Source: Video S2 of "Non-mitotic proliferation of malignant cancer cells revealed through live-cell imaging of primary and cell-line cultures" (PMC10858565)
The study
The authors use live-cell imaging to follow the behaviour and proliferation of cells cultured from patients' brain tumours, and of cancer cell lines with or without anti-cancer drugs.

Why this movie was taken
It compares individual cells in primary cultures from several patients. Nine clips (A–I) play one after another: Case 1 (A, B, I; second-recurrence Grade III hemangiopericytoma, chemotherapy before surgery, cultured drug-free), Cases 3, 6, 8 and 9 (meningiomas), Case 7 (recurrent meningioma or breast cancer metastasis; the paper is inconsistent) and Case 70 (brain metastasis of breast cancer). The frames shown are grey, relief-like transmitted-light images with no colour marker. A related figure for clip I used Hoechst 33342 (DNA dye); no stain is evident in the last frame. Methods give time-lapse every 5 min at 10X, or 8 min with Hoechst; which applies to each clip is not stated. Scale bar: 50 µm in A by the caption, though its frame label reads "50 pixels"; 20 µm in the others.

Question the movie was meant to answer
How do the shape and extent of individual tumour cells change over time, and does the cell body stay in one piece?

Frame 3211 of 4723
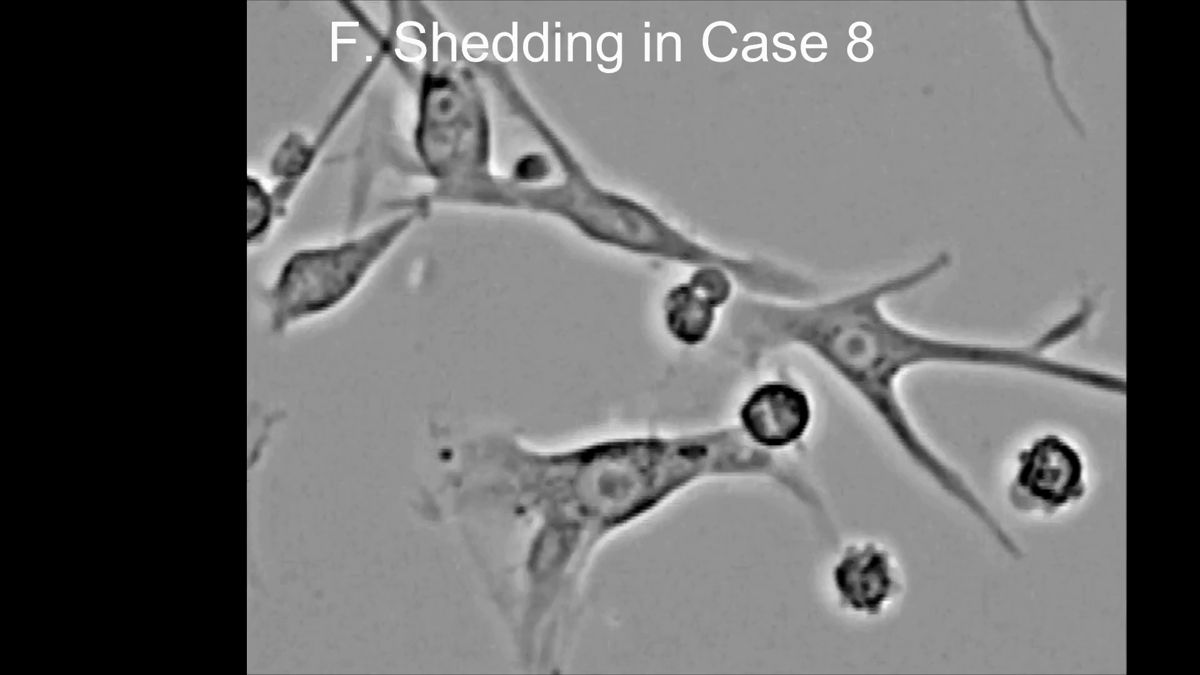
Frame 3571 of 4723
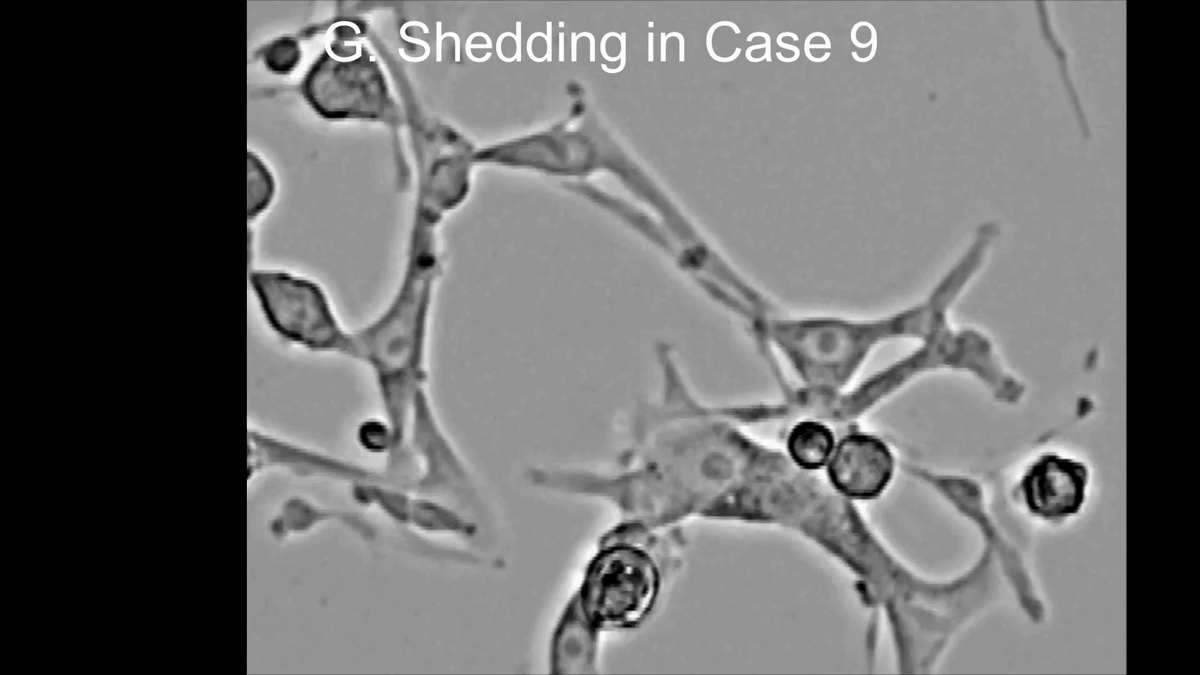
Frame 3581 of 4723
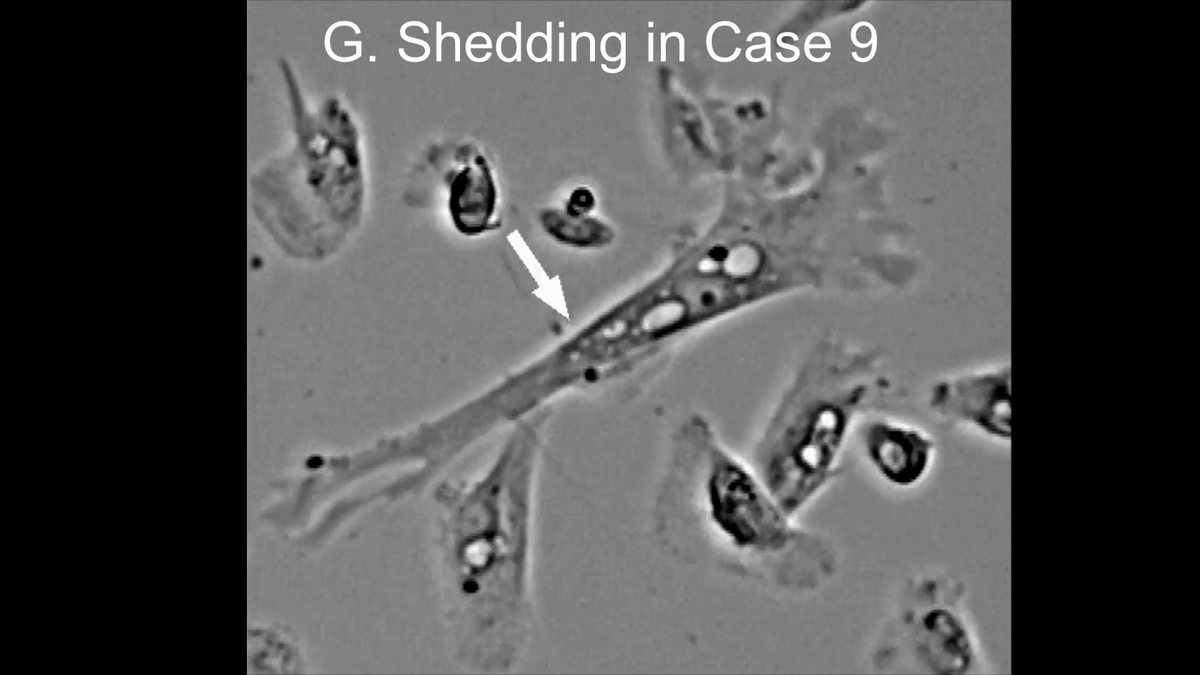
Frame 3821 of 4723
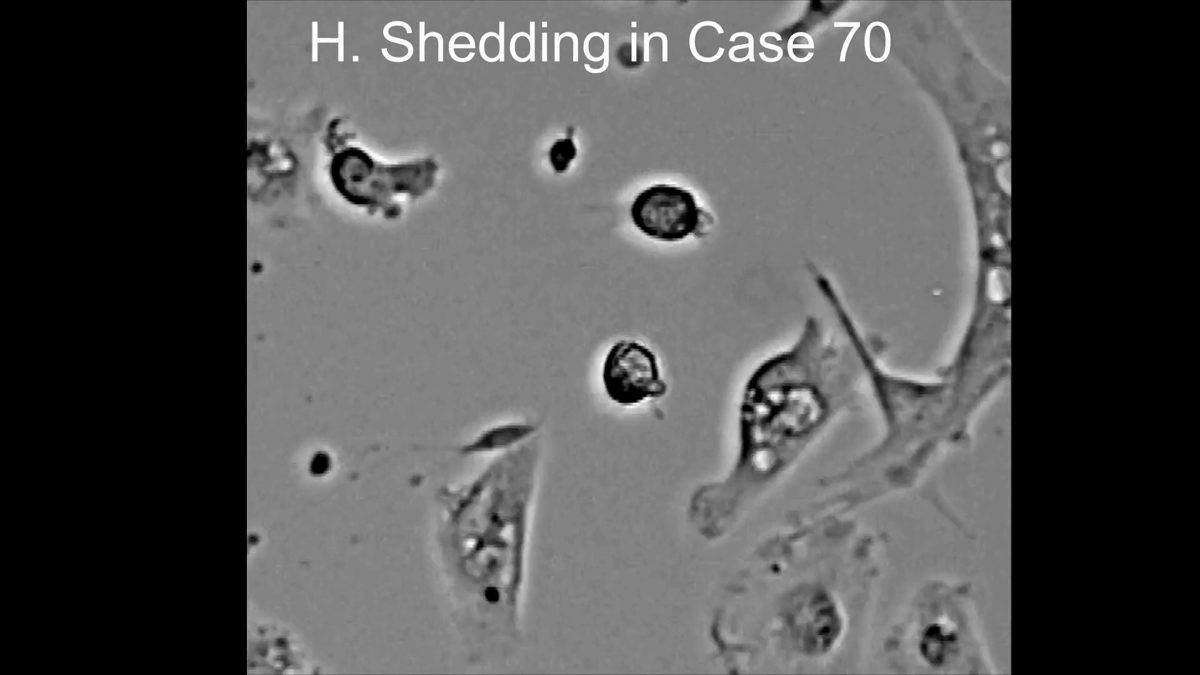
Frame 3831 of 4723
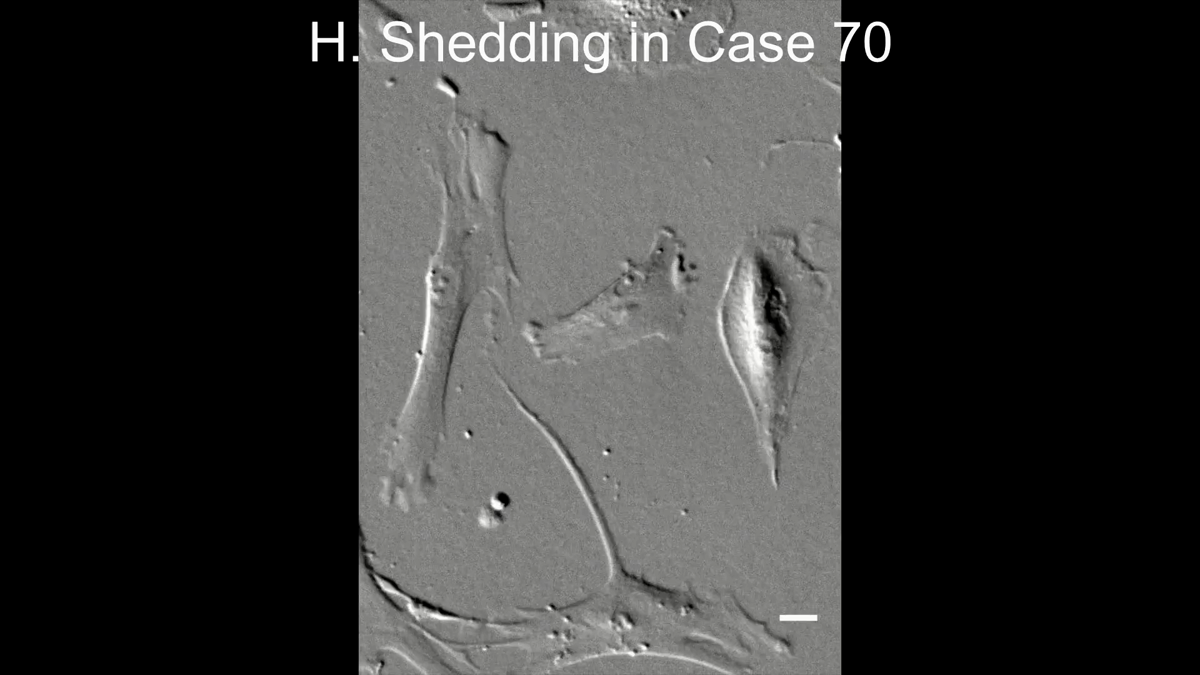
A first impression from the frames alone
A shed spindle is carried off by a rounded cell and set down again near its starting place. Seen: the spindle lies beside the lower cell at 3671. A rounded cell sits at the lower cell's tip with a small piece beside it at 3798. At 3821 a spindle again lies near the original place and the rounded cell is clear of it. My notes follow it between these frames by shape and position. Inference: shed cytoplasm can be handled and released without being consumed, which differs from ordinary clearance. The rounded cell could be a macrophage or a tumour cell.

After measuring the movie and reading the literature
Shed tumour cell piece passes a neighbour, returns
In one event, a piece left behind by a meningioma cell's retracting tail slid past a rounded neighbouring cell and came back without being seen to be eaten; what moved it is unknown, but it was not simply stuck to that cell and carried.

The key limits come first. My test of whether the spindle and the rounded cell move together failed its positive control: two vacuoles inside one cell, which travel together, gave no correlation either. I therefore do not use it. Only every eighth video frame is available, and the clip has no stain. What follows is one event.

A large, vacuole-bearing meningioma cell (Case 9) pulls in its tail, leaving a dense spindle on a thin thread that runs towards it and a smaller spread cell beside it. The first reader thought a rounded cell then carried this spindle off and set it down again. The trip is there; carrying is not supported.

The spindle moves from x = 440 px at 3665 to 544 at 3745, before lying against the rounded cell. It goes on to 669 at 3785 and is back at 498 by 3825. Jitter is only a few pixels and there is no splice. Size and darkness fit one object that shortens and lengthens, but one step, 3785 to 3793, covers 86 px and rests on likeness alone.

The rounded cell is not a visitor. It is the spread neighbour on the same thread, which rounds up at 3737 beside a fixed fibre. The spindle slips past it, from 111 px on its left to 54 px on its right, and back, so it was not simply stuck to the cell. They step in opposite directions in 7 of 10 steps, against 2 of 9 for the vacuoles. Partial dragging by the cell's foot is still possible. The spindle is outside the cell in every sampled frame, and the lower cell's tip touches it as it returns.

The mover is untested. Pulling by leftover threads is slightly favoured over crawling. Threads show at some steps but not others. Against crawling, two of two shed pieces measured in clips A and H scarcely move, and Case 11 pieces stay in place. For crawling, one A549 piece slides along a rounded cell, rounds and leaves. Video S1 shows nothing similar in sampled frames.

The authors marked this thread and piece with arrows. In the passages, Figs. 3 and 8 and supplement text that I read, they do not describe the trip. Cytoplasts moving on lines are already known. What is left is a single natural example of un-engulfed passage and return. A membrane label, a DNA stain and full-rate frames would decide its cause.

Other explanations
(1) Dragged or pushed for part of the trip by the round cell, through its foot or surface contact: about 20%. For: touching or nearly touching from 3753 to 3817; the correlation test cannot exclude it. Against: it slips 165 px past the cell and was moving earlier.
(2) Engulfed and released: about 2%. Against: outside the cell outline in every sampled frame; unsampled frames unknown.
(3) Outgoing and returning objects differ, or the cell's foot is mistaken for the piece at 3785: about 8%. For: 86 px jump. Against: similar size and darkness; foot and piece seen together at 3769 and 3801-3817.
(4) Part of the lower cell's tip: about 2%. Against: origin from the tail; clear of the tip at 3761-3785.
(5) Drift or splice: excluded at this scale.
(6) Macrophage or tumour identity of the round cell: untestable without a marker; it was a spread neighbour one sampled frame before rounding.

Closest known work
Nearest: PMC10858565, the source (opened): shedding, acquisition by another cell, a 'new live cell' from a shed piece; no out-and-back path. PMC7500557 (opened, passages): REF52 and HT1080 cytoplasts; cites Graham 2018 and Goldman 1973 (not opened) for nucleus-free 1D and 2D migration. Same: cell bodies without nuclei can move on lines. Differs: made by mass enucleation. PMC12341899 (opened, passages): enucleated Amoeba proteus keep migration patterns; different organism. PMC13419584 (abstract only): motile neutrophil cytoplasts. PMC7617726 (abstract only): migrasomes, vesicles on retraction fibres released or taken up. Left as new after 7 searches: one shed tumour tail piece passing a neighbour and returning, cause unknown.

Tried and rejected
Step correlation as a test of carrying: failed its positive control, so withdrawn as evidence; dropping the 86 px step or all of 3785 left it near -0.25. Automatic vacuole tracking picked halos. Engulfment and release: not seen. Elastic thread to the left trail as the only return force: no continuous left thread at 3761-3785, though it may be below resolution. Automatic A549 track included the scale bar or larger cell and was discarded. Speed in micrometres per minute: not given.

